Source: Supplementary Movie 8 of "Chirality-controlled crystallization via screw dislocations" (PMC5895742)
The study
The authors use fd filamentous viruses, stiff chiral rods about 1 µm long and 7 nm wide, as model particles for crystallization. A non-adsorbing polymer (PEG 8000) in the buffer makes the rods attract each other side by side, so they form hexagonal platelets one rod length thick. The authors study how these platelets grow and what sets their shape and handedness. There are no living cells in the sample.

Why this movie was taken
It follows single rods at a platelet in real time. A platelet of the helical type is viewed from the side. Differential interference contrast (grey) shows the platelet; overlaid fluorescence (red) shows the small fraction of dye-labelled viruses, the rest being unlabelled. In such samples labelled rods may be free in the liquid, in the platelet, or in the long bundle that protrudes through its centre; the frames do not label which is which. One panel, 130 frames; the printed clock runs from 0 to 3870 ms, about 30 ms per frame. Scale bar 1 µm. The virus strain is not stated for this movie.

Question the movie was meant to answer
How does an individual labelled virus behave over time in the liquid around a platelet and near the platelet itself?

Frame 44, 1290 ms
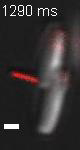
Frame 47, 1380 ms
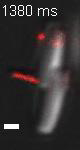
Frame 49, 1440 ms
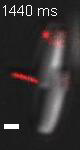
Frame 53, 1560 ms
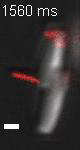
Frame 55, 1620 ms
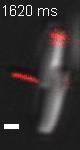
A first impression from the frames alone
Capture appears to go by partial contact with about half the rod protruding, then a fast slide into register along the rod's own axis. Frames: the virus comes from the flat-face side, turns from nearly end-on to crosswise by 1560 ms with about half its length beyond the face, and by 1620 ms spans the slab with little protruding. It then stays to the end of the movie. Knowledge: depletion energy grows with side-by-side overlap, so each bit of sliding gains free volume for the polymer, and friction between parallel rods can be low enough to permit it. Inference: the capture route may be align, touch by half a length, then zip in along the axis, rather than landing in full register. Free axial diffusion could also cover 0.4 µm in 60 ms, so only the stop at register, not the inward move, points to attraction.

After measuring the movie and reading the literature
Virus docks offset, then settles into register
In the one capture filmed, a glowing virus reached the rim of a virus crystal about half a length out of line, came into line within about 60 ms and then kept rattling along its own length by about 0.1 µm; whether it was pulled into line or drifted there cannot be told.

First, what cannot be settled: there is one capture. Contact at the key frames cannot be proved, because depth is not recorded, and the one available test of a pull, whether the last steps beat free motion, came out against it.

The movie does show what the first reader described. The labelled virus nears the platelet's end from the flat-face side while turning crosswise. At 1560 ms its centre is about 0.5 µm out of register and 14° off its final direction; at 1590 ms it is parallel but about 0.3 µm out; at 1620 ms it is in register, and it stays there for the rest of the movie. None of the 75 later frames is displaced as far to that side, although one reaches +0.29 µm the other way. Its sideways position is already within the later rim range, which fits contact before register without proving it.

'Fast slide' is too strong. The last two steps along the axis, 0.18 and 0.29 µm, compare with a free rms of 0.20 µm and a largest free step of 0.37 µm, and five of seven free steps already pointed inward. Plain diffusion would gain this much in two frames about 5% of the time, in an event picked because it succeeded. So the offset arrival is seen; the pull is inferred.

After capture the rod keeps moving along its own axis, sd 0.105 µm, around a fixed mean, with a spread that saturates within about two frames. Synthetic rods on real backgrounds give 0.028 µm, and both rod ends move together, so most of it is probably real. Against this, the offsets correlate weakly with fitted width, amplitude and lateral position. The contrast is with bright edge clusters in Movie 1 (0.013-0.015 µm) and the bundle rod in Movie 2 (0.009 µm), though neither is a matched single edge rod. If all the spread is real, it suggests at most about 13 kT at full overlap, by a simple model.

The paper prints the straddling state in Fig. 3b at 0.90 s but does not discuss it; its caption mentions only lateral diffusion. Mobile edge-bound fd rods are known, and partial contact followed by overlap-increasing sliding is well shown for mineral plates and crosslinked actin. This is a plausible single example of a known kind. Also against easy capture, a rod that touched the bundle tip earlier left again. Many captures at under 10 ms per frame would be needed, comparing inward and outward steps after lateral contact at several polymer concentrations.

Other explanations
1. Free diffusion into near-register, with contact only at frame 54 or 55 (about 35%). For: step sizes, 5 of 7 free steps already inward, frame 53 is 14° off axis and slightly foreshortened. Against: lateral position already at rim height.
2. Projection only: the rod passed in front of or behind the rim at frames 53-54 (within rival 1). Cannot be tested; no depth.
3. The offset at frame 54 is the tail of ordinary bound rattling. Against: 0 of 75 later frames are as negative. For: one later frame reaches +0.29 µm. Only frame 53 is clearly distinct.
4. Pivot about one touching end rather than pure slide (10-15%). Angle and length change together from 53 to 54; 54 to 55 is purely axial.
5. Artefact of compression, jitter or background: under 5% for the approach. For the post-capture rattling perhaps 15%: offsets correlate weakly with fitted width, amplitude and lateral position, though synthetic rods and the joint motion of both ends argue it is mostly real.

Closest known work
Nearest for this system: PMC5895742 (opened), the same event, reported as attachment plus lateral motion. PMC5658384 (passages read): fd membranes; edge-bound rods diffuse along the edge at 0.0186 µm²/s and attach to and detach from the solid; my lateral MSD slope gives about 0.015 µm²/s. Nothing on arrival from liquid or axial register in the passages read.
Nearest for the mechanism: PMC12717213 (passages read): gibbsite plates attach with partial overlap, then slide to increase it, slowing down; differs in particle, forces and staggered end state. PMC8319318 (passages read): anillin slides actin to maximise overlap; crosslinker-driven, depletion excluded there.
PMC4995677 (passages read): fd with depletant, nematic droplets, no docking in what was read.
Left as new: one example of offset arrival of a single depletion-attracted virus, and its axial rattling after capture. From memory only, rods protruding from fd membranes by axial fluctuation are already an established topic; the papers I tried were not available.

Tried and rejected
'Fast slide': rejected, steps equal free steps. Platelet or camera motion as cause of the rattling: rejected. Fit noise as the whole cause: rejected (0.028 against 0.105 µm), but weak coupling to fitted width and amplitude remains. Return steps after large excursions as proof of a restoring force: not used, since noise about a fixed mean gives the same. Second contact, against easy capture: the labelled rod that touches the bundle tip near frames 14-20 leaves again, so apparent partial overlap led to capture in 1 of 2 contacts seen; that one was with the bundle, depth unknown. Ten literature searches of open titles and abstracts found no docking report for depletion-attracted viruses.

